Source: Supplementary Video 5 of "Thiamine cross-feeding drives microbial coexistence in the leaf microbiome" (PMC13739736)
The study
The authors survey microbes on wild Arabidopsis thaliana leaves and test, in the laboratory, whether and how two of them affect each other: the yeast Dioszegia hungarica and the oomycete Albugo laibachii, an obligate plant parasite whose infection starts with swimming zoospores.

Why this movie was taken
To look directly at the two microbes together, away from the plant. Dioszegia strain EY cells from a fresh agar plate were streaked on a slide, and hatched A. laibachii zoospores in water were dropped on top under a raised cover slip. Transmitted-light microscopy (40x or 64x lens), no fluorescent marker; the cells are not labelled in the frames. The first and last frames show different fields, so this seems to be several clips joined, at various yeast densities; Videos 5 and 6 together hold eight independent cases, but the split is not stated. The stated interval is 0.167 s per frame, played 10 times faster at 60 frames per second; many frames in this file are repeats. No clock is printed. Scale bar 5 µm.

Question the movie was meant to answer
How do zoospores move and behave when yeast cells are nearby?

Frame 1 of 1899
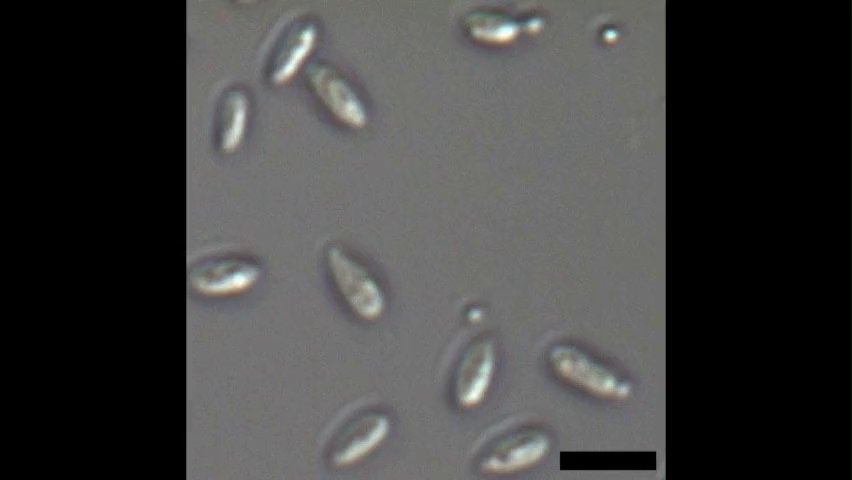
The system pairs a non-motile yeast with a parasite that should swim. Dioszegia is a basidiomycete yeast that multiplies by budding; it has a rigid wall and no flagella, so any movement it makes here must come from Brownian motion, flow or being pushed. A. laibachii releases motile zoospores (PMC3130010). In the related oomycete Phytophthora, the hair-bearing anterior flagellum gives most of the thrust, and on arrival the cell drops its flagella and walls itself in as a cyst (PMC9068220). That brief naked phase is probably when a zoospore is most exposed to neighbours. With the plant removed, the experiment asks whether nearby yeast alter its behaviour.

At the start, elongated to teardrop-shaped yeast about 3–4 µm long lie well apart, at least two with a small polar knob, probably a young bud. Two free spheres of under 1 µm are the presumed zoospores: in companion clips that the authors describe as one zoospore with one or three yeast, such a sphere is the object that matches. They are far smaller than Phytophthora zoospores, about 9 by 5 µm, and I see no flagella, so debris or bacteria also fit by size.

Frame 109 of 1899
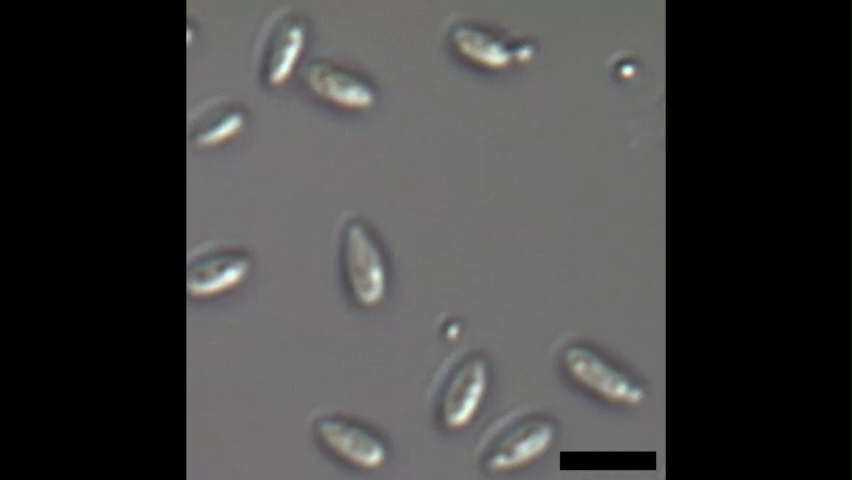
The yeast cells are behaving as passive particles, turning and shifting in place without travelling anywhere. The cell at the lower left swings through roughly 70°, one near the upper left tilts from upright towards horizontal, and others turn the opposite way or rock back and forth. Neighbours share no clear drift, which argues against a strong current. Thermal buffeting is the likeliest cause: if the stated interval applies here, about 18 s have passed, or less if frames repeat, enough for a 4 µm cell in water to reorient this far. Such freedom also suggests the cells are not stuck to the glass or to each other.

The two polar knobs turn with their larger cells, which supports the bud reading. The two presumed zoospores, the free spheres, wander independently and end less than about 2 µm from where they began, by short steps in changing directions. Phytophthora zoospores swim at over 100 µm/s (PMC9068220), so these spheres are not swimming as a healthy zoospore would.

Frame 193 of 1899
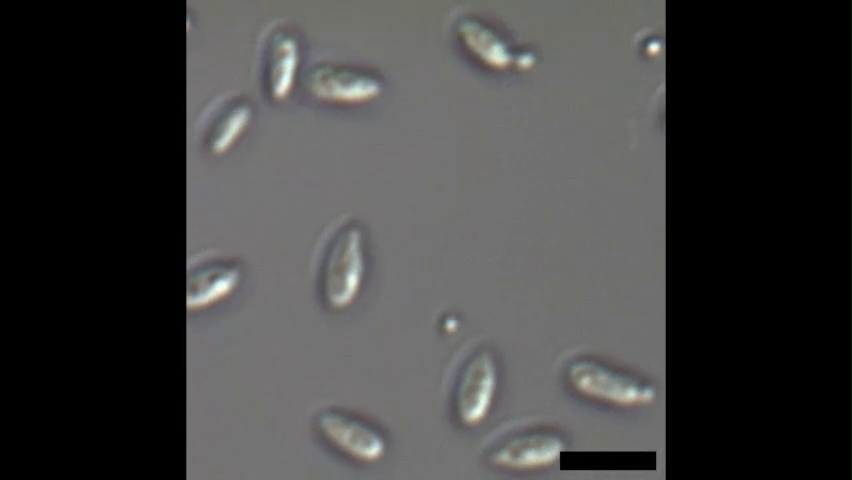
The yeast population is still only jostling, and the motion now looks more clearly thermal because it scales with particle size. The presumed zoospore near the middle wanders about 2–3 µm away, then back almost to where it began, while most full-sized yeast shift by roughly a micrometre or less. A current would carry both the same way, and a swimmer would keep a heading for at least part of its path; this sphere does neither.

The yeast also turn in three dimensions: the cell near the upper left briefly foreshortens, as if tipping on end, then lies flat again, and the central teardrop rocks about 25–30° past upright. The close pair at the upper left shift their relative angle, so they are probably neighbours rather than firmly stuck together. Both polar knobs stay with their parent cells, fitting attached buds.

A faint cell edge shows at the right margin, too little to identify. The spheres and yeast have not yet met, so this stretch shows the free wandering of both.

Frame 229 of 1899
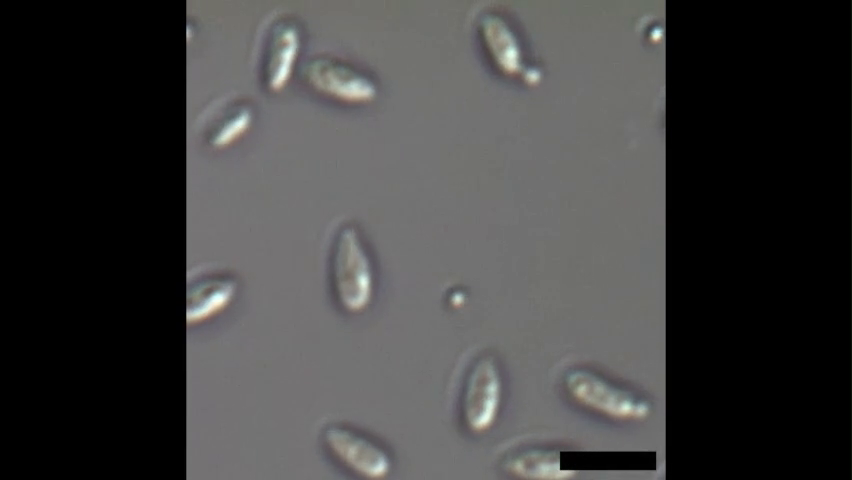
The yeast still show only passive jostling. The lower cells slip down and the upper ones slightly up, all by less than about 1 µm. The presumed zoospore in the middle zigzags, ending roughly 1.4 µm from its start and moving opposite to the nearest yeast. With no shared drift, sustained heading or sudden displacement, Brownian motion remains the simplest explanation for both over what would be about 6 s at the stated interval, so the sphere gives no sign of beating flagella.

The most useful detail is the budded cell at the top: it turns by about 20° while its small knob stays at nearly the same off-axis position on the pole. The two therefore turn as one rigid body, strengthening the case for an attached bud over a free sphere resting nearby. The central teardrop swings back through upright.

The faint edge at the right margin remains unidentified.

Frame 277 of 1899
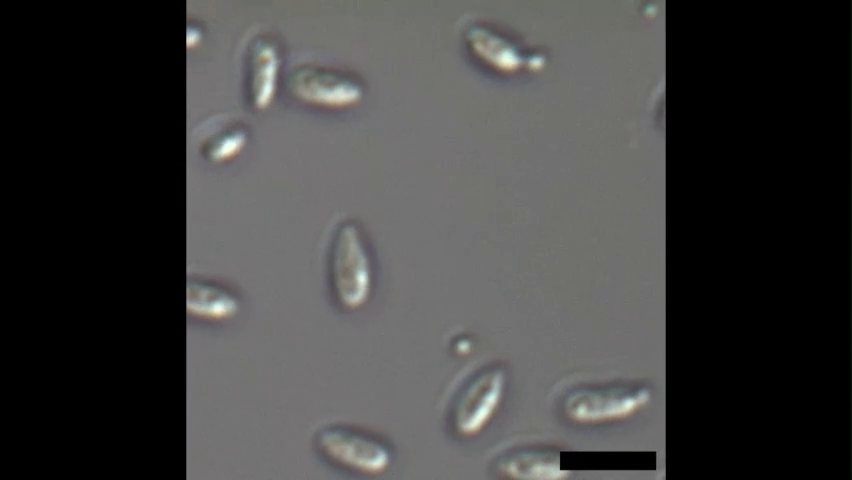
The yeast remain passive particles, but this interval better shows how freely they are suspended: they tumble in depth as well as in the plane. The small cell at the upper left shortens to roughly half its length and then begins to lengthen again, which a walled cell would do by tipping on end, not by contracting. Both budded cells turn by about 30° in one sense, while the left-edge cell and the one left of the lower budded cell turn the other way, so rotational flow does not explain the motion. Both knobs stay with their parents throughout.

The presumed zoospore near the middle moves about 2.5 µm, far more than most yeast, and dims and recovers as it leaves and re-enters focus; the one at the upper right also fades. This fits small bodies diffusing through a water layer deeper than the focal plane. The move brings the middle sphere towards the lower-centre yeast, but a random walk would do this by chance as easily as a directed approach.

The body at the right margin has edged in slightly, with a yeast-like rim, so it is probably another yeast.

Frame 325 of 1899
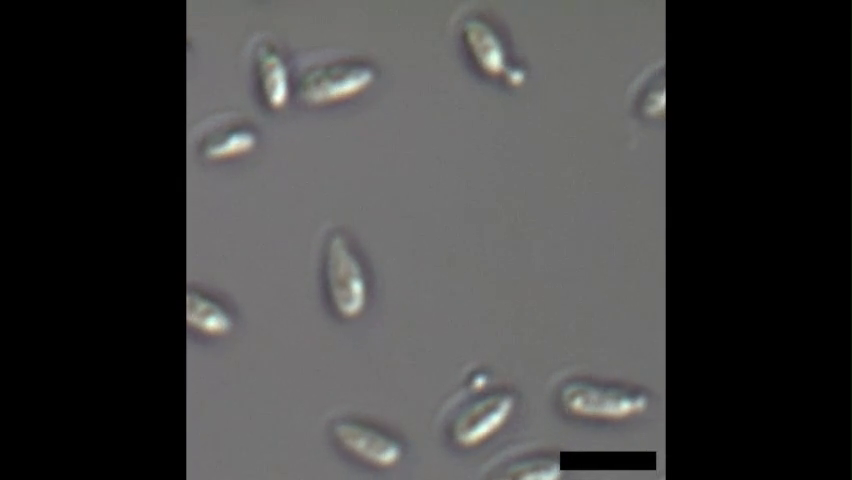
The two microbes now meet: the presumed zoospore drops about 1 µm early on to the flank of the lower-centre yeast and stays beside it for the rest of the interval, probably 6–7 s or less. It shifts position by up to about 1 µm relative to that cell instead of turning with it, unlike the true buds, so it may be loosely held or simply lingering by diffusion. It does not flatten, burst or stop moving on contact, and such a brief stay cannot show adhesion.

Both budded cells turn with their knobs still attached, in the same direction as the left-edge cell, while the central teardrop and the close pair at the upper left rotate the opposite way. This again argues against one rotational flow carrying the sphere to the yeast.

The body at the right margin now shows a smooth rim and bright, granular contents, supporting its identification as another yeast.

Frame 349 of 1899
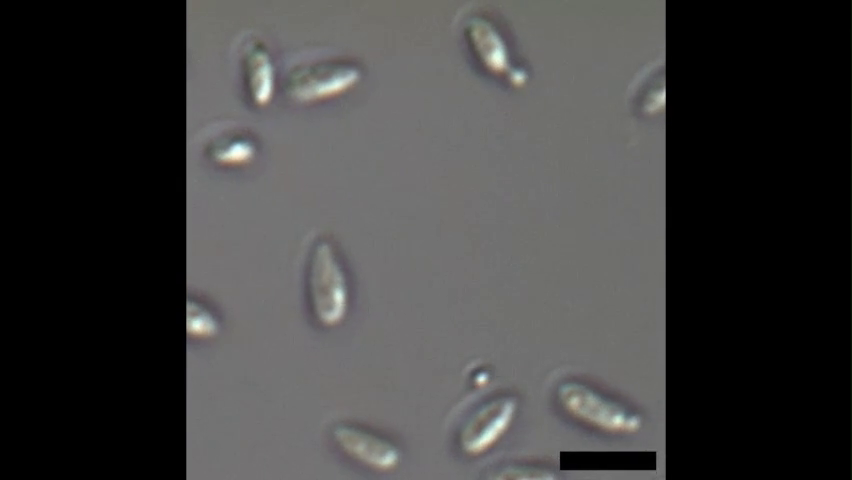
The presumed zoospore lingers near the lower-centre yeast over what would be about 4 s, but it keeps shifting and the gap widens slightly, which favours lingering by diffusion over firm adhesion. Neither cell changes visibly as a result of the meeting.

The yeast remain passive. The central teardrop, the close pair and the left-edge cell all slide left, by roughly 0.4–1 µm, the nearest thing yet to a shared drift. The small cell lying between the pair and the teardrop barely moves, however, and neither does the upper budded cell, so a uniform current does not fit. Chance diffusion or a weak local flow would both explain it. The pair keep almost the same spacing as they shift, which hints at loose coupling, perhaps through the thin water between them, but does not show that they are attached.

The small cell shortens, lengthens and shortens again, consistent with a rigid cell rocking in depth. The lower budded cell turns by about 15–20° with its knob still attached.

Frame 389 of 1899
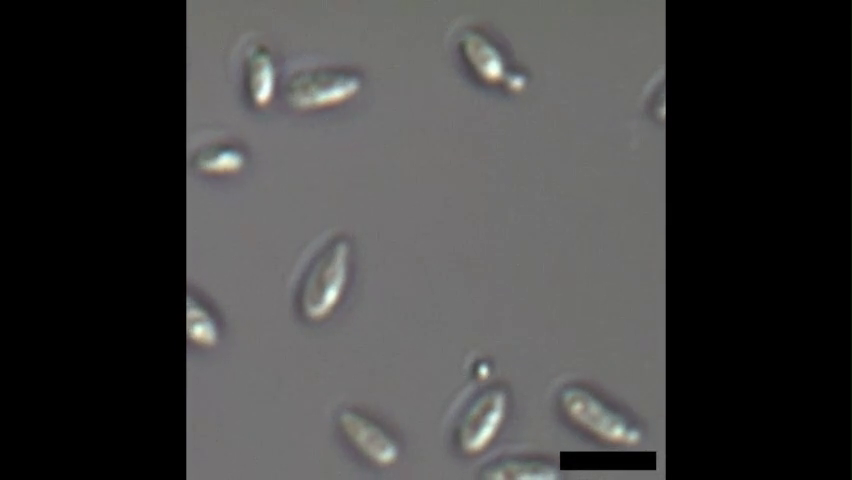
The presumed zoospore still hovers by the lower-centre yeast without sticking: it nears the cell's tip, moves off to its side, then comes back above the tip as the yeast turns more upright. It has now stayed within about 1.5 µm for what would be up to 17 s. At the sphere's own mobility, diffusion alone would give a stay that long in very roughly one encounter in five, so attraction is possible but not needed.

The yeast are still being moved passively. The central teardrop swings clockwise by roughly 25–30°, pausing partway and briefly reversing, while its centre stays nearly in place; that halting path fits thermal torque on an asymmetric walled cell better than steady flow. The small cell above it drifts only about 0.8 µm as it rocks in depth.

On the upper budded cell, the knob now projects more to the side, with a narrower junction visible. The cell and its bud probably rolled to show the neck from another angle, since bud growth would be too slow to see here.

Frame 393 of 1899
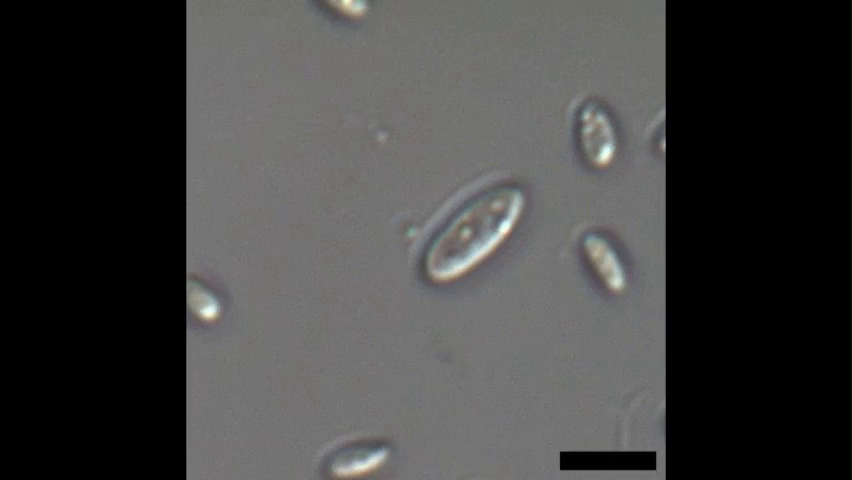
The recording switches to a different field here, so the yeast have not dispersed, swollen or lost their buds, and the first encounter has no visible end; the cells followed until now are simply out of view. The change is abrupt and complete, far faster than diffusion or growth could manage.

The new field is another sparse yeast population, with most cells again about 3–4 µm long, walled and granular, and no clear buds. One cell stands out, a smooth ellipse roughly 6–7 µm long with a firm rim and a few refractile bodies inside, possibly lipid droplets or vacuolar granules. Its outline and rim match its neighbours, and companion clips contain equally long yeast in budding pairs and chains, so it is probably a large yeast cell.

A tiny sphere lies beside its flank and a fainter one below its lower end. They resemble the spheres of the first field and are the presumed zoospores here, already close to a yeast when the clip begins. A faint curved edge at the lower right margin is unidentified.

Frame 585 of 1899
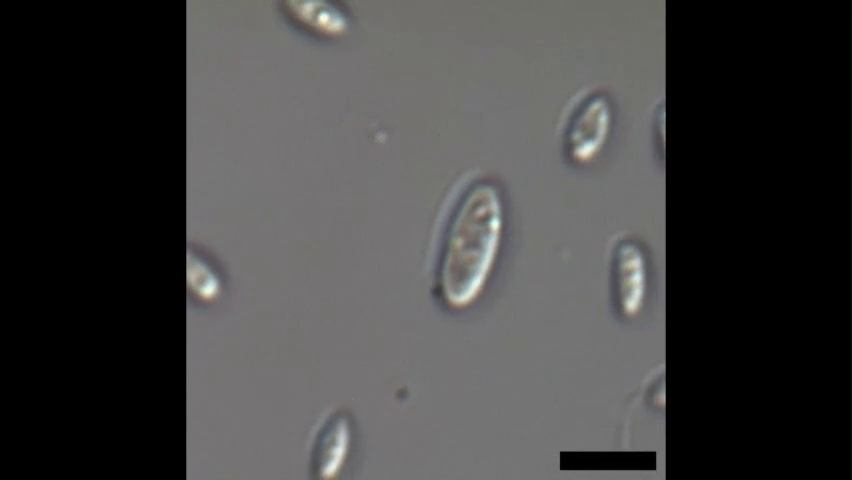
One presumed zoospore keeps company with the large yeast while another leaves it. The first stays beside the yeast's flank and lower end for the whole interval, about 32 s at the stated rate, shifting by fractions of a micrometre and moving in and out of focus as the cell turns. Loose tethering would fit, and so would repeated short returns by diffusion. The second comes within about 2 µm of the yeast's lower end early on, then wanders off to about 5 µm below it, so the same yeast did not hold both.

The large cell itself behaves as a passive, rigid body: it turns gradually by roughly 30° toward upright while its centre moves less than 1 µm and its outline stays unchanged, as expected of a yeast. The two yeast to its right rotate the opposite way, and the lowest cell swings irregularly with a reversal, so thermal torque explains the turning better than a shared flow.

Another cell edges into view at the lower right margin. The faint curved line beside it stays nearly fixed and does not beat, so it is not a working flagellum.

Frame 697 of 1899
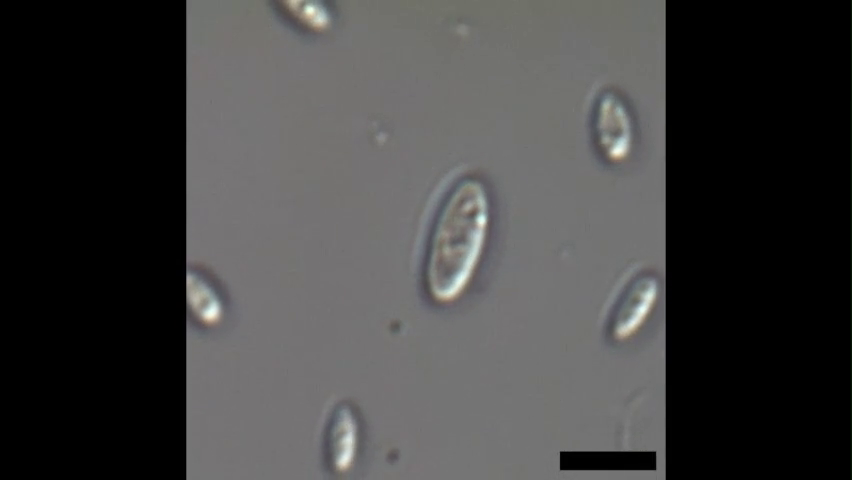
The presumed zoospore beside the large yeast comes away. It slides round to the cell's lower end, is lost from view for a few seconds, then reappears just below the tip and moves off, ending about 2–3 µm from the cell. Its contrast changes as it shifts in depth. Release with no visible damage to either cell means the contact was reversible: weak attraction or chance lingering, not firm adhesion.

The second presumed zoospore meets the lowest yeast instead. It drifts down, comes alongside that cell's flank late in the interval and ends a micrometre or two away. A small elongated body also appears near the upper margin and tumbles there; it could be a bacterium.

The large yeast turns a little further upright, then swings back about 10–15° while shifting less than 1 µm. This reversal suits thermal torque on a non-motile walled cell. The two yeast to its right rotate about 30–40° in opposite senses, so no common flow drives them.

The cell at the lower right leaves view, but the faint curved line stays put, so the line probably lies on the glass.

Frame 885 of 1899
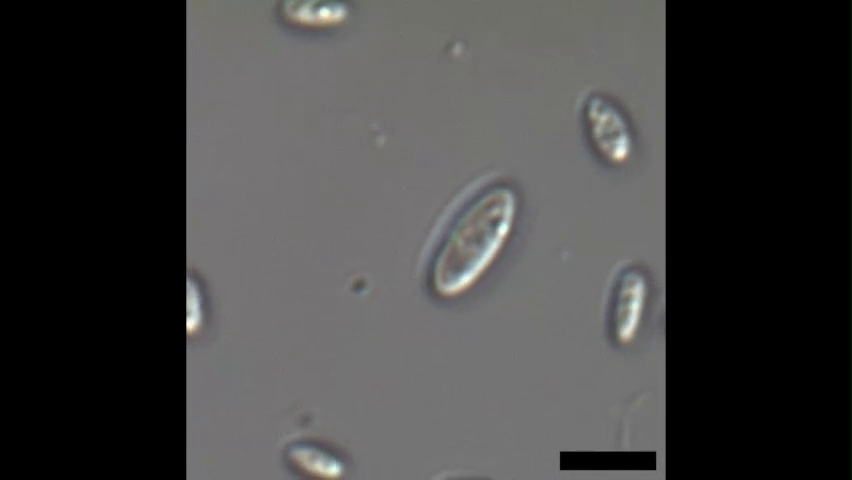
Both presumed zoospores return to their yeast without staying attached. The one near the large yeast comes back to within about 1 µm of its lower flank in mid-interval, then wanders about 4 µm away. The other reaches the lowest yeast, touches or overlaps its flank and then its upper end for several seconds, drifts 1–2 µm off and comes close again. Repeated approach and release by short, reversing steps suits diffusion, perhaps with weak attraction, better than adhesion or steered swimming.

The large yeast still behaves as a rigid, passive body. It rocks almost upright, then swings back roughly 30° over what would be about 31 s, shifting only about 1 µm. The bright granule near its upper right flank keeps its place throughout, so the contents turn with the wall, and neither its shape nor its granules suggest a response to its visitor.

The lower right yeast reverses at about the same time, but the upper right one turns oppositely, arguing against a shared flow. Only a rim of another body shows at the bottom margin, too little to identify.

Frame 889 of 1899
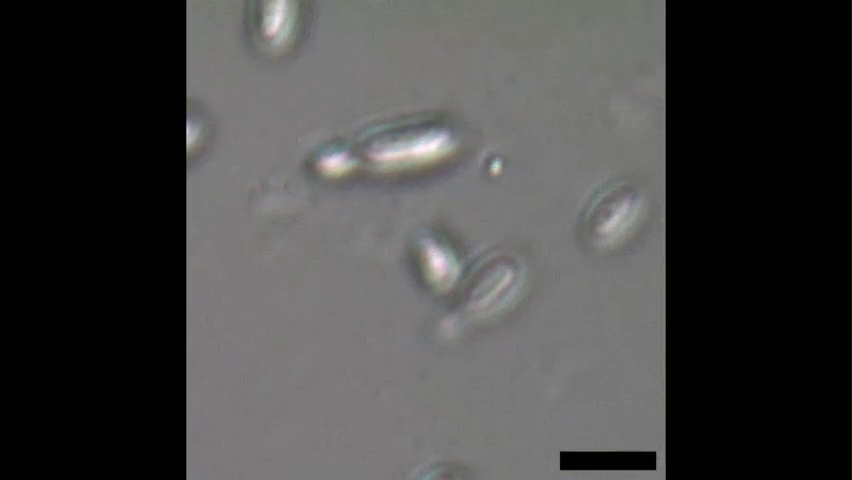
The recording switches to a third field, so the large elliptical cell did not bud, divide or swim off. It remained non-motile until its clip ended, which fits a large yeast.

The new yeast population shows more advanced signs of budding. The longest cell, about 5 µm, carries a rounded body of roughly 2 µm at one pole with a pinched junction between them, probably a mother and a well-grown bud made before the cells left the agar. A second cell has a small, blurred knob at its lower pole, probably a younger bud lying at another depth. A third cell lies against that one's flank, where contact could be chance or weak adhesion.

A bright sphere of under 1 µm lies free about 2 µm beyond the larger mother's unbudded end. It is the presumed zoospore of this field and the thing to watch for an approach. Whether each bud turns rigidly with its mother will test the budding readings. A faint granular patch beside the largest bud is unidentified.

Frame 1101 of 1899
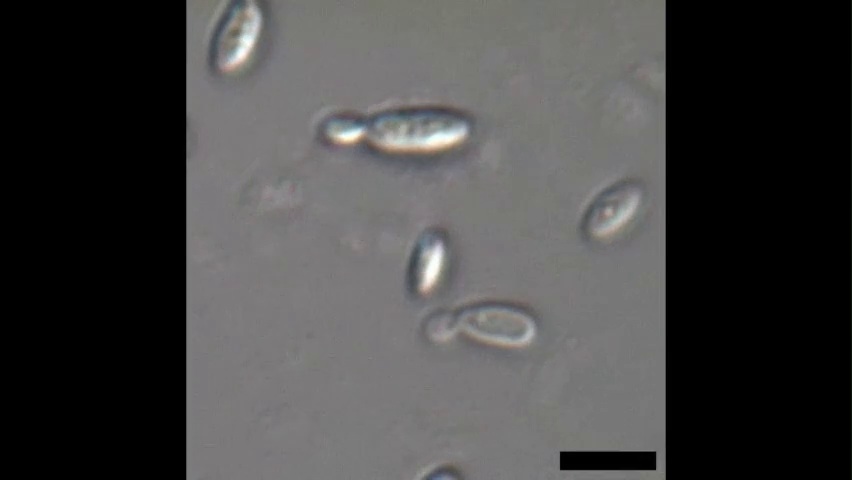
The presumed zoospore meets the larger budding mother and keeps returning to her. It reaches her unbudded end within a second or two, passes along her body, above or below it, to near the bud, then slips out at her upper flank. It wanders up to about 2 µm away, comes back to the flank and is hidden against her again at the end. Over what would be about 35 s it neither fixes to one site nor leaves, so it is exploring her neighbourhood by short steps; diffusion could do this, and weak attraction would help.

Both budding yeast turn as rigid units, which confirms the bud readings. The lower mother swings roughly 55–60° clockwise with its bud fixed at the same pole, and the larger mother tilts, then swings back past level with its bud in line. Sharper focus midway reveals narrow necks on both, so the lower bud's clearer outline is not growth.

The third cell separates from the lower mother's flank, so their contact was not firm adhesion. Reversals and the almost stationary right-hand cell favour thermal motion over flow. The granular patch stays put, probably debris on the glass.

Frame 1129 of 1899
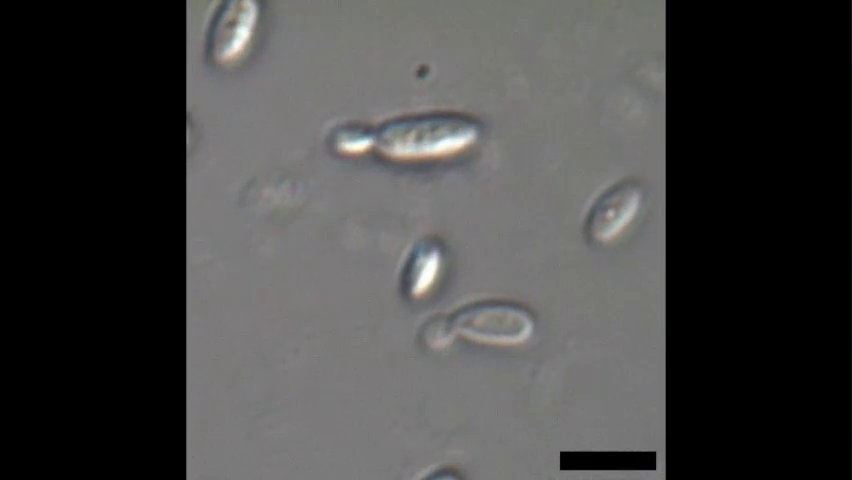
The presumed zoospore comes back into view and moves off from the larger budding mother, again without sign of firm adhesion. Over what would be about 5 s, it emerges at her upper flank and moves to roughly 2 µm from it, with one brief return on the way, while the mother shifts about 0.6 µm the other way and tilts slightly. It had probably been hidden above or below her. The halting retreat cannot be told from diffusion. Having spent the whole clip within about 2.5 µm of her, it could be weakly attracted, but at its mobility chance alone would keep it there in about one case in three to six.

Both budded yeast turn slightly anticlockwise with their buds fixed in place, whereas the cell between them turns clockwise. That weakens the case for a shared rotational flow and favours thermal motion. Neither mother nor bud changes shape after the contact. The granular patch stays put.

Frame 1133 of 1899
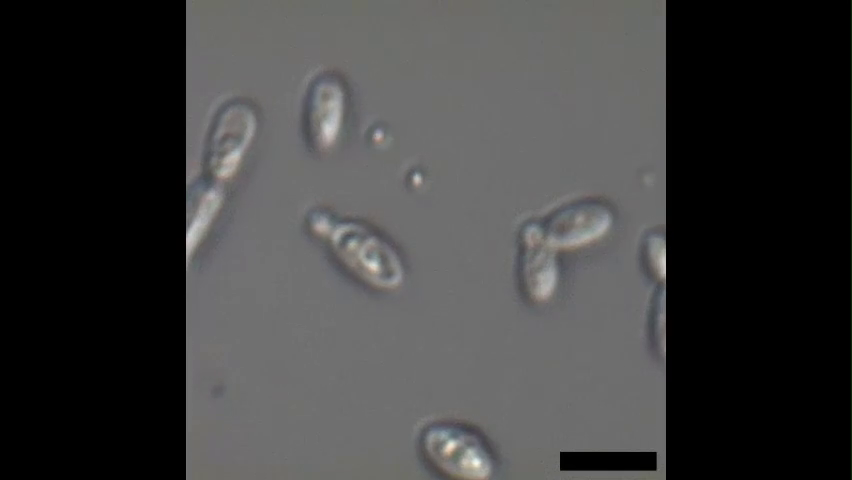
The recording moves to a fourth field, so the previous budded mothers neither separated from their buds nor swam off. This yeast population is more often in contact than the earlier ones. Pairs sit end to end at both side margins, and two cells meet at an angle near the middle, with a small knob where they touch. A knob at the pole of one partner could be a young bud, making the pair a mother with bud beside a neighbour, or mother and daughter that have not fully separated. Chance contact is also possible, and whether the partners turn together will tell.

One clearly budding mother, nearly 5 µm long, carries a bud of roughly 1.3 µm at one pole. Ring-like bodies inside it are probably vacuoles or lipid droplets.

Two free spheres, each under 1 µm, are the presumed zoospores; one lies within about 2 µm of a single yeast and the other between that cell and the V-shaped pair. A fainter sphere near the right margin and a dark speck at the lower left may be further examples out of focus. A single view cannot show motility.

